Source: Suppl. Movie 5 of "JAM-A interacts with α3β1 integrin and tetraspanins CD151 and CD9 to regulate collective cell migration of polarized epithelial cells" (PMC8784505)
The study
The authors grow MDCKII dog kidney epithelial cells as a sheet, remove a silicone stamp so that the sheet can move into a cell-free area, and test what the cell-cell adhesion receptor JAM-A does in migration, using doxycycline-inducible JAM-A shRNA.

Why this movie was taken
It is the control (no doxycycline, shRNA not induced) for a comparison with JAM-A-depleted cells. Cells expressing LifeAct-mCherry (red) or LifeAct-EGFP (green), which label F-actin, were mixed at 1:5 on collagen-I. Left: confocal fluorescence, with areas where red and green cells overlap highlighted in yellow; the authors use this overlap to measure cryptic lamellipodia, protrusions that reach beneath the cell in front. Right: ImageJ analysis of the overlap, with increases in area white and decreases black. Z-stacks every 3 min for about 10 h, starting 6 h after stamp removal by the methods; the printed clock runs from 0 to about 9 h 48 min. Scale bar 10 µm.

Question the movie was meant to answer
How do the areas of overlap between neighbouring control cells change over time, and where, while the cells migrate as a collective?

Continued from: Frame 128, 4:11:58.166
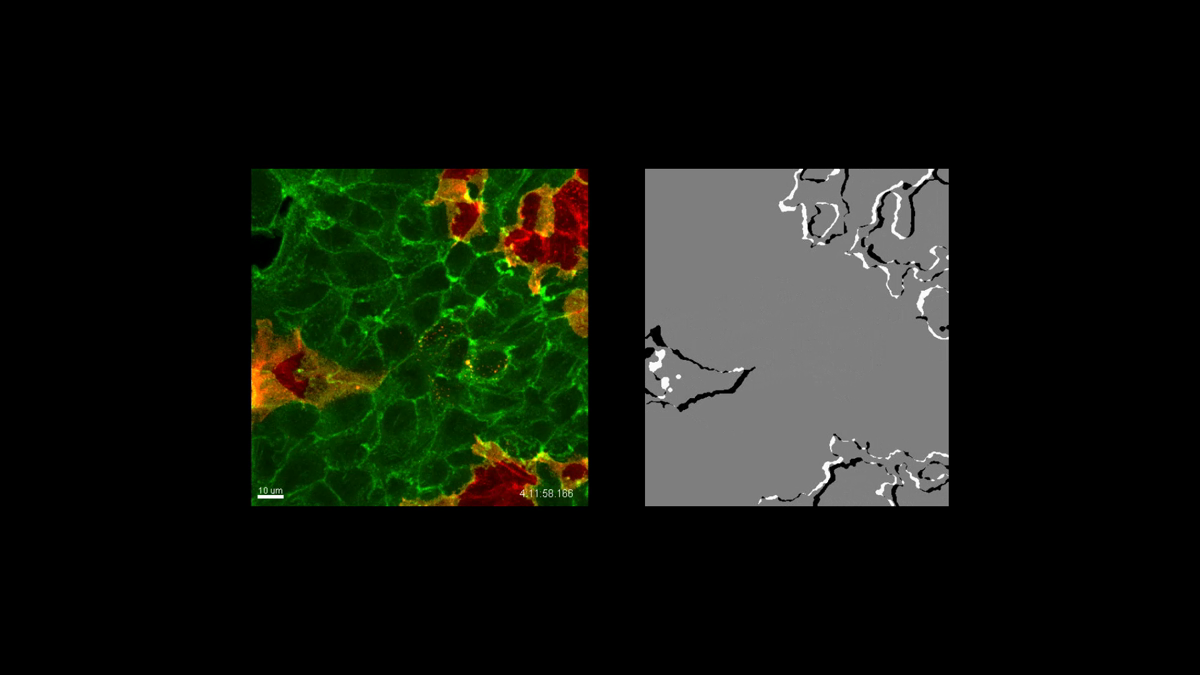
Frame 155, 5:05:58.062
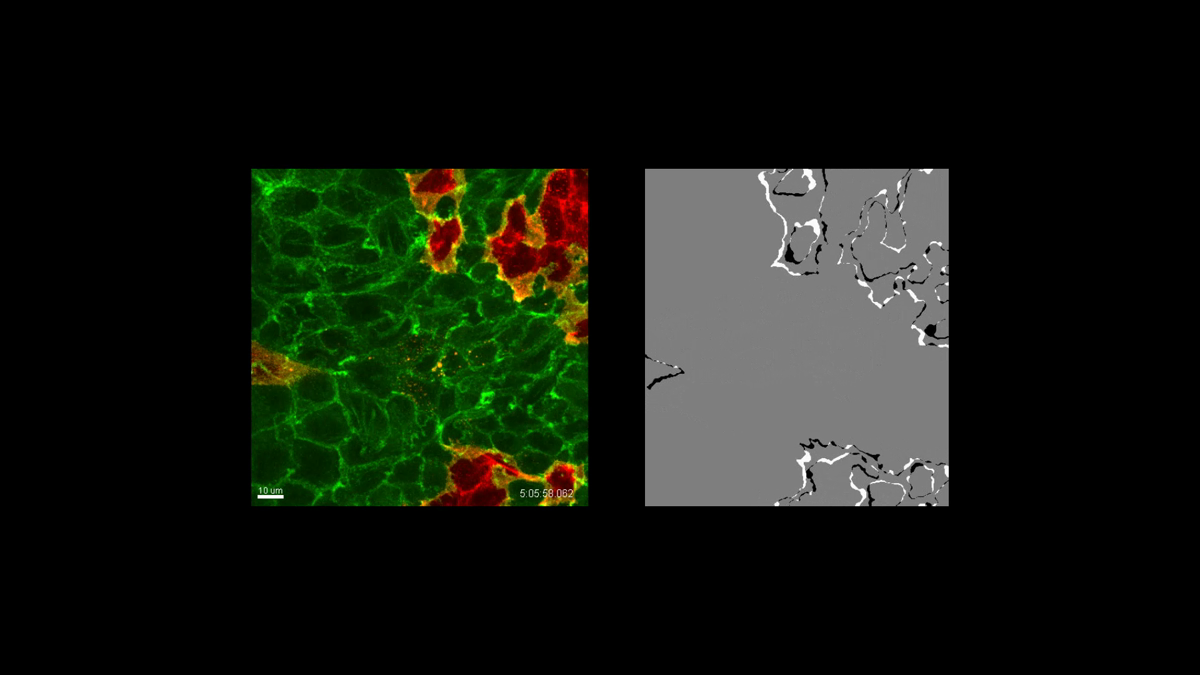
The sheet carries its edge and the tracked mCherry follower out of the field, so the evidence now comes from cells further back. The last open space disappears by 4:30, and the follower's front and overlap-free centre leave by about 4:56, too early to tell whether EGFP neighbours were closing over that centre. Its tail travels about 25 µm in all, with a jump of roughly 12 µm between 4:39 and 4:48, most of it within the first three to six minutes, which again suggests that a rear attachment yielded.

The mCherry cells behind make smaller overlap changes. The lower cluster extends its gap-facing corner about 13 µm, with gains ahead and losses behind, while a bright F-actin bundle persists across its body. The upper small cell and its neighbouring cluster also move toward the gap, but broaden overlap lobes sideways, so protrusion is not strictly forward in every follower.

Several EGFP cells now show long F-actin bundles running roughly with migration, probably under tension, while cell borders stay continuous.

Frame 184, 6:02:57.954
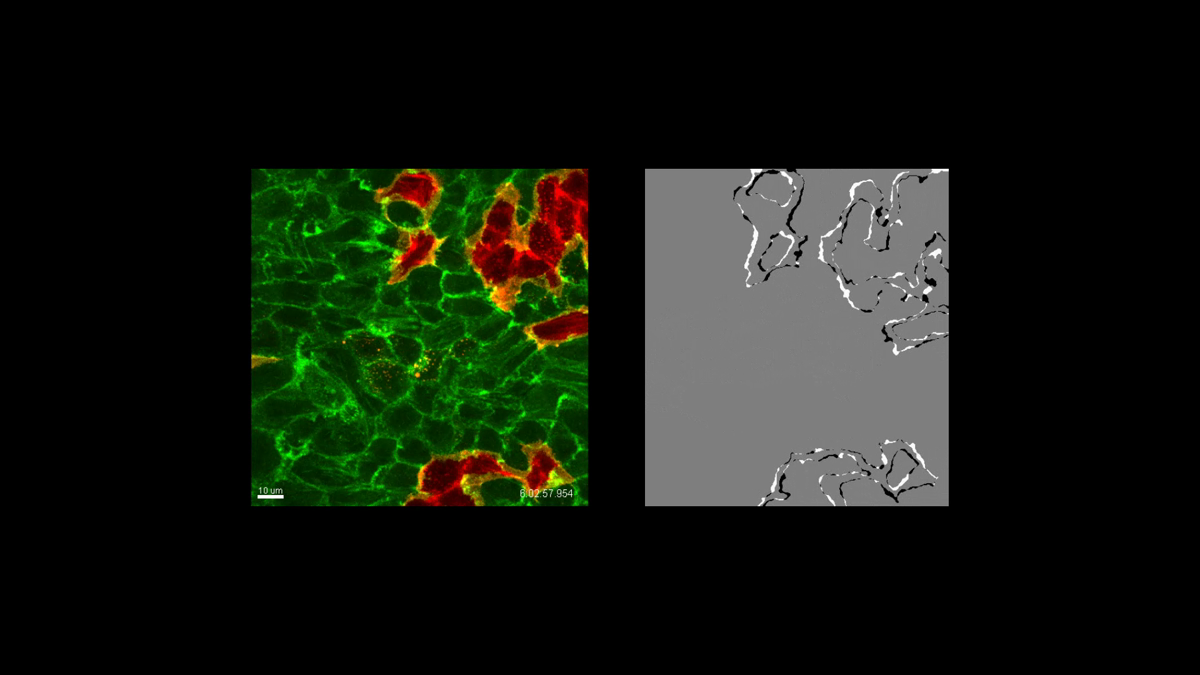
The mCherry cells all keep moving toward the gap, but each polarises differently. The upper small cell turns its broad outline into a pointed front by 5:33, with F-actin concentrated there, and travels about 12 µm while its rear corners thin to spikes, probably trailing attachments. The cell entering behind the neighbouring cluster is straighter and faster, stretching along the direction of travel with actin-rich edges and advancing roughly 16 µm; its overlap forms a narrow rim.

That cluster advances more slowly and carries its sideways lobe with it, broad and F-actin-rich by 5:54. A lateral overlap lobe can therefore last an hour without steering the group. Gains on gap-facing flanks and losses on rear flanks largely record translocation.

An EGFP cell between the upper mCherry cells widens and gains a bright F-actin rim, while EGFP cells beside the cluster sharpen their cortical outlines from 5:42, probably as junctional tension rises locally. No break opens between cells.

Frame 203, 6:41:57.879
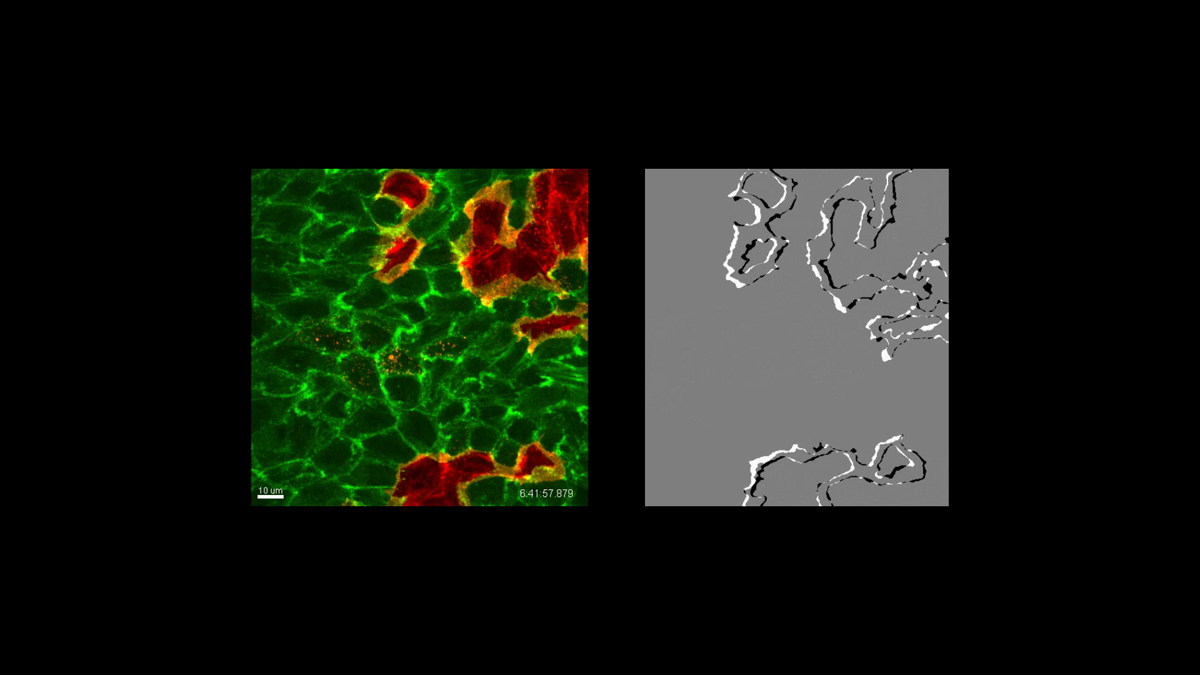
The mCherry followers broaden their fronts while the sheet keeps moving. The upper small cell's pointed front blunts from about 6:21 as overlap spreads along its gap-facing flank, and its rear spikes are largely drawn in by 6:42. It advances only about 6 µm, so its point was transient. The neighbouring cluster's sideways lobe is taken up into a wide rim, with its main gains on the gap-facing side. The straight cell, earlier the fastest, slows to about 5 µm. Its overlap widens around a narrower overlap-free centre and a side protrusion grows, consistent with protrusion competing with its forward axis.

The lower cluster moves about 9 µm. EGFP cells carrying mCherry puncta, probably vesicles, move 10–12 µm with their neighbours still in place, so junctions hold despite uneven speeds. Near them, parallel F-actin bundles fade while cortical outlines strengthen, suggesting load shifts toward junctions.

A large loss the analysis scores at 6:30 is an EGFP cell partly encircled by mCherry overlap, probably reclassified as its thin rim opened, not a retracting lamellipodium.

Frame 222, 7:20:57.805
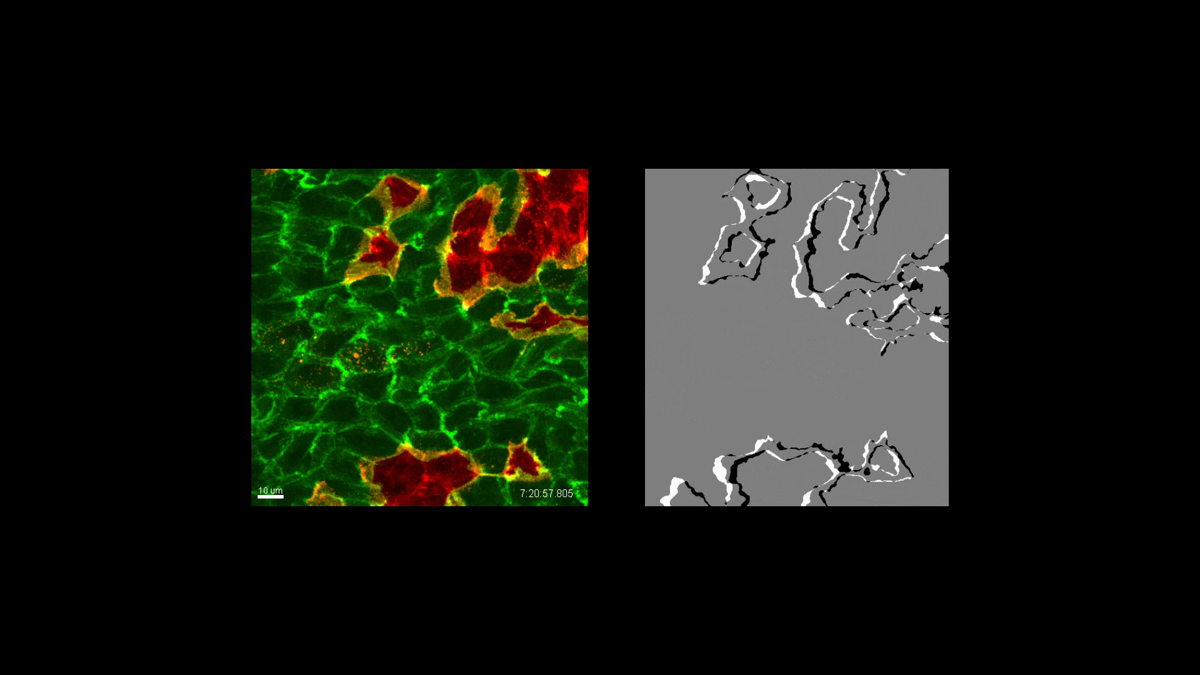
The mCherry followers turn sideways reach into forward travel, leaving laggard contacts as stretched strands. The straight cell speeds up again, its front gaining about 9 µm. The side protrusion I read as competing with its axis keeps its tip nearly fixed and thins to a tether by 7:03, which is still attached as a fine thread at 7:21, so it became a trailing attachment.

The upper small cell spreads a broad, filament-streaked overlap by 7:03, then draws it into a pointed front corner, which advances about 10 µm overall. An EGFP F-actin bundle runs ahead from near that corner, suggesting it is under tension. Its front thus alternates between broad and pointed.

The lower cluster's front gains about 12 µm but the small cell behind only about 5 µm, so the overlap bridge between them narrows to a strand while surrounding EGFP borders stay closed.

Overlap entering ahead of that cluster is scored wholly as gain, loss, then gain within 12 minutes, probably a thresholding effect rather than protrusion and retraction.

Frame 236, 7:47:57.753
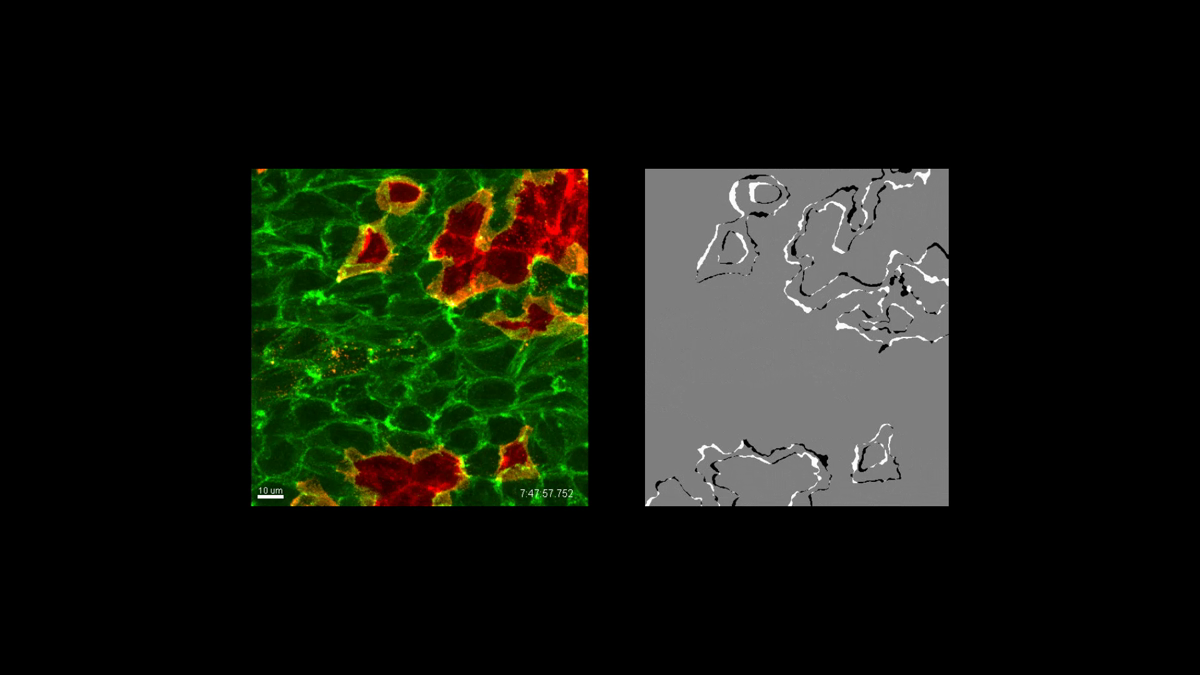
The mCherry followers and the EGFP cells between them now move at unequal speeds. EGFP cells with puncta advance about 9 µm and the lower cluster's front about 7 µm, but the upper small cell and the straight cell gain only about 4 µm. From about 7:30 more EGFP cells in this middle zone elongate and show F-actin bundles along the migration axis, probably because faster cells are pulling on slower ones. The shift of load toward junctions I proposed at 6:42 was therefore temporary, if it occurred.

The strand behind the lower cluster, already faint at 7:27, is gone by 7:33, so this contact has probably given way. The small cell then directs a lobe about 5 µm sideways, while EGFP borders around it stay closed. The straight cell's side tether lasts longer: it is still a distinct mCherry thread at 7:39 and fades to barely detectable by 7:48, which makes it a contact held for well over an hour.

Behind the upper small cell, its mCherry neighbour rounds up within a nearly complete overlap ring and barely advances. The straight cell broadens its overlap around a shorter overlap-free centre. Contact area can thus grow without faster migration.

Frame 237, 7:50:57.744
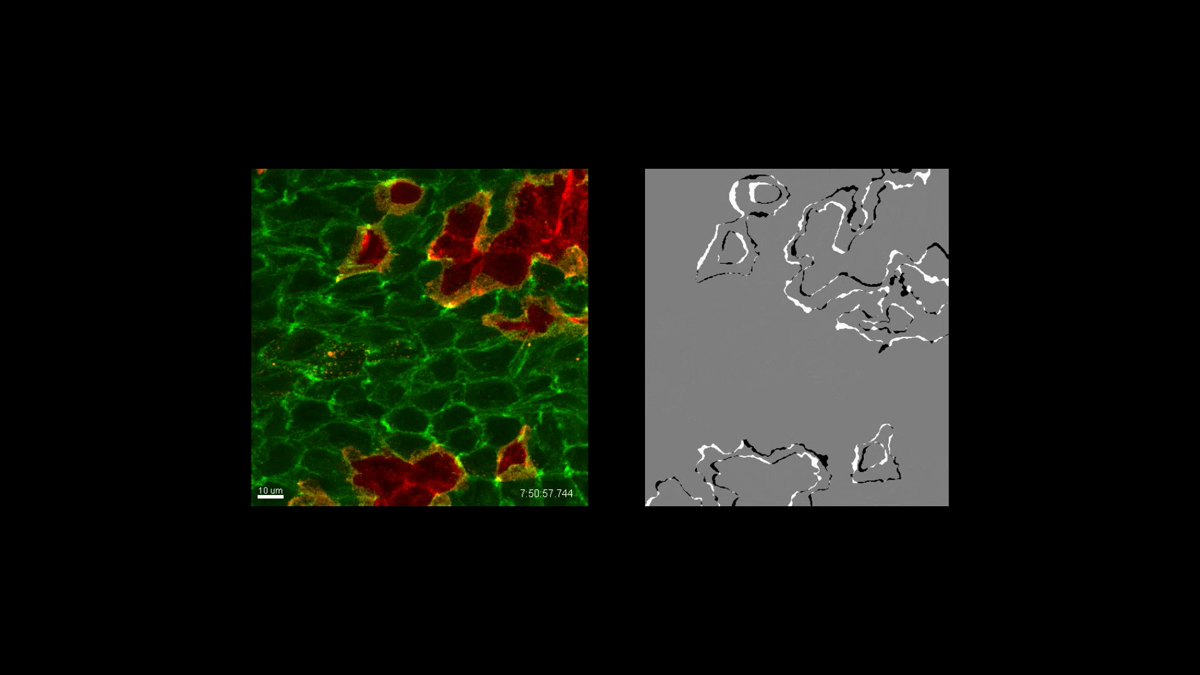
The sheet barely changes over these three minutes. The fronts of the lower cluster, upper small cell and straight cell move by no more than about 1–2 µm, and EGFP cell borders stay closed around them. The mCherry followers also keep their overlap rims and side lobes, so these contacts are stable on a scale of minutes, with no new protrusion or clear release.

Long F-actin bundles look dimmer across many EGFP cells, and in the large mCherry cells too. Both reporters drop together by about a fifth over the whole field, as they also did in single images at 3:30, 3:54 and 7:24, and the filaments keep their directions, so this is an imaging dip rather than stress-fibre disassembly. It therefore gives no evidence that tension has dropped. The fading bundles and stronger outlines I read at 6:42 are not explained this way, because overall brightness was steady then; whether load moved toward junctions remains untested.

The overlap analysis is unchanged from 7:48, so its gains and losses add no new evidence here.

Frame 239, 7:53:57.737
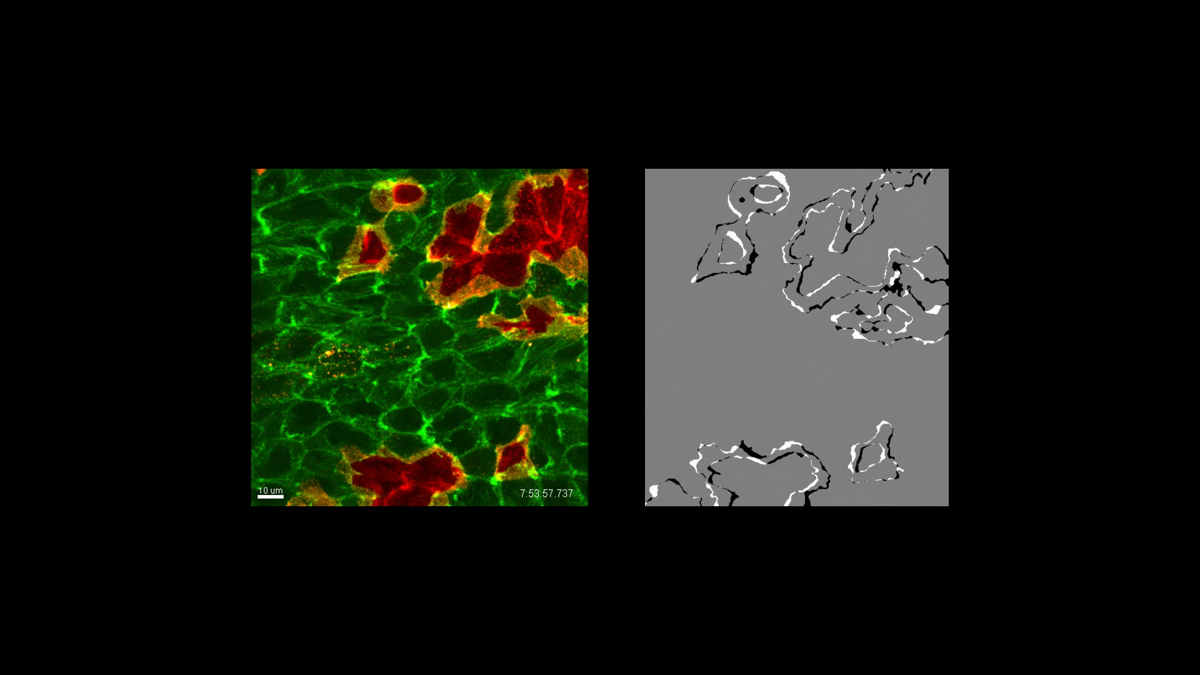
The sheet creeps forward by only about 1–2 µm in three minutes, and no contact between the mCherry followers and their EGFP neighbours visibly forms or breaks. The straight cell's gap-facing tip makes the clearest gain, about 2 µm, while the overlap-free strip behind it narrows around an actin-rich streak, probably as its thin front narrows or its EGFP neighbours close over it. The other followers keep their overlap rims.

LifeAct brightens again in both reporters, at EGFP vertices and borders, in the long bundles and along the outlines of the large mCherry cells. Recovery of the whole field by the next time point confirms that the preceding dimming was an imaging dip, not stress-fibre disassembly, so it is no sign of rising tension either.

The thin gains and losses mostly fit small shifts of whole cells. The analysis scores change over about 6 min ahead of each image, so it should not be read against the three minutes just passed.

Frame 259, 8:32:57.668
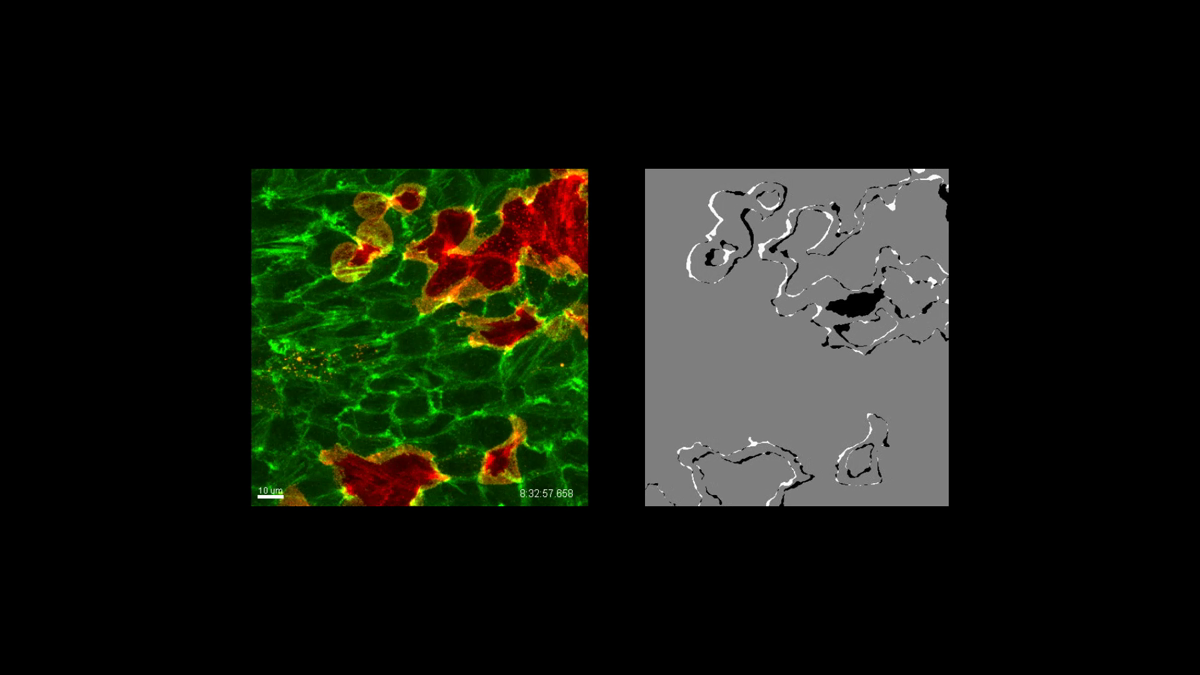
Two mCherry followers are transiently pinched into two-lobed shapes and almost lose their overlap-free centres. The upper small follower keeps its gap-facing corner stretched until about 8:09 and draws it in by 8:15; by 8:27 it has two smooth, rounded overlap lobes, facing forward and toward the rear and side. An EGFP F-actin strand ends in the notch between them, probably a neighbour's junction pinning the edge while membrane spreads on either side. Its centre halves to about 45 µm² and its footprint grows to about 380 µm², yet the lobed front nets only about 2–3 µm, so again more overlap does not mean faster travel. The rounded cell behind goes through this first: by 8:03 it is a dumbbell crossed by EGFP F-actin at its waist, its centre falls from about 60 to 10 µm² by 8:15, then partly reopens in the rear lobe by 8:33.

The neighbouring and lower clusters advance about 9 µm and EGFP cells with puncta about 11 µm, with borders closed, and EGFP cells of the middle zone align their F-actin more strongly with migration. The straight cell gains about 8 µm while its overlap-free centre widens, so its earlier narrowing was temporary, and its side tether is gone. The small cell behind the lower cluster lengthens its side lobe while moving forward.

The large gain at 8:27, scored as loss by 8:33, is an EGFP cell nearly encircled by mCherry rims, so it is probably reclassification, not protrusion and retraction.

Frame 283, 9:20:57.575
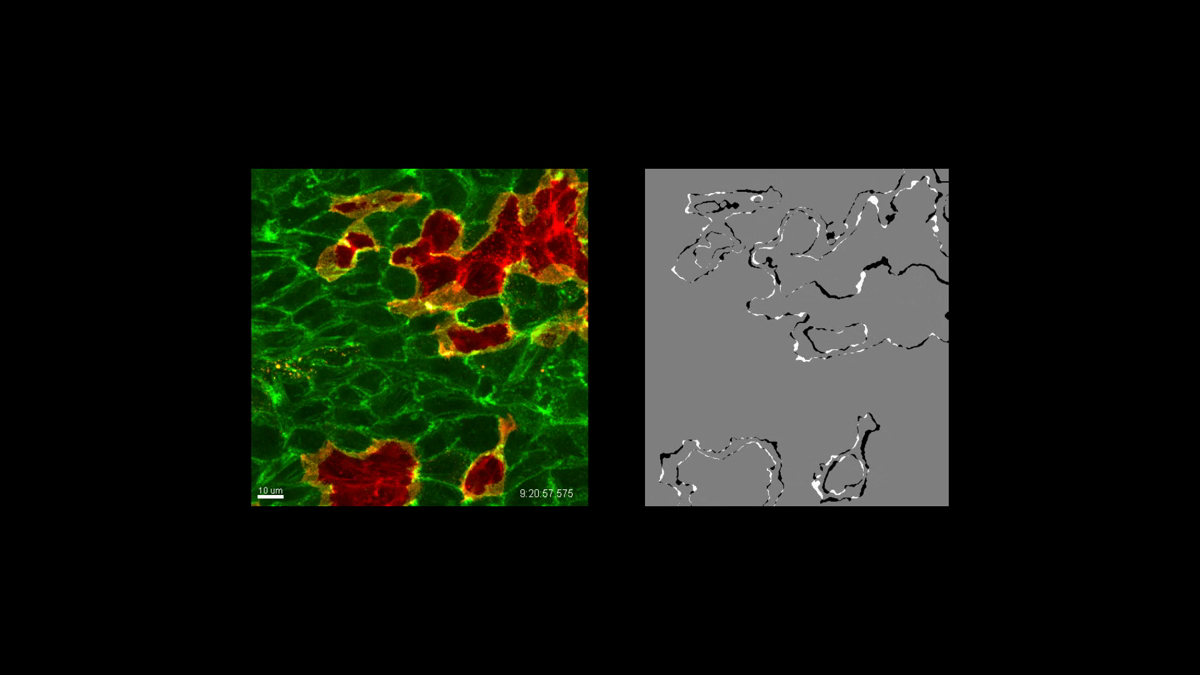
The mCherry followers continue toward the gap while lateral contacts are stretched, and the sheet slows somewhat: punctate EGFP cells advance about 8 µm in 48 minutes, near 10 µm/h against about 17 µm/h in the interval before. The two-lobed cell behind the upper small follower elongates further, its waist filling in, to roughly 35 µm, its front gaining about 9 µm while its rear barely moves. The small follower's rear-side lobe narrows into a bridge to that cell as its overlap-free centre reopens to about 80 µm² and its footprint shrinks back, so the covering was not lasting. The reopened centre forms two patches meeting at an F-actin-rich notch, which fits one cell still pinched there, although two closely joined cells could look similar.

The straight cell shortens: its rear draws in about 13 µm while its front gains about 8 µm and overlap fills out its forward corner into a blunt edge. The lower cluster similarly pulls in its pointed rear early. Behind it, the small cell's body advances about 6 µm and rounds, drawing its side lobe into a thin tether, probably still anchored at its tip.

EGFP borders stay closed. The huge gain scored at 9:12 covers an EGFP cell ringed by mCherry overlap, again probably reclassification.

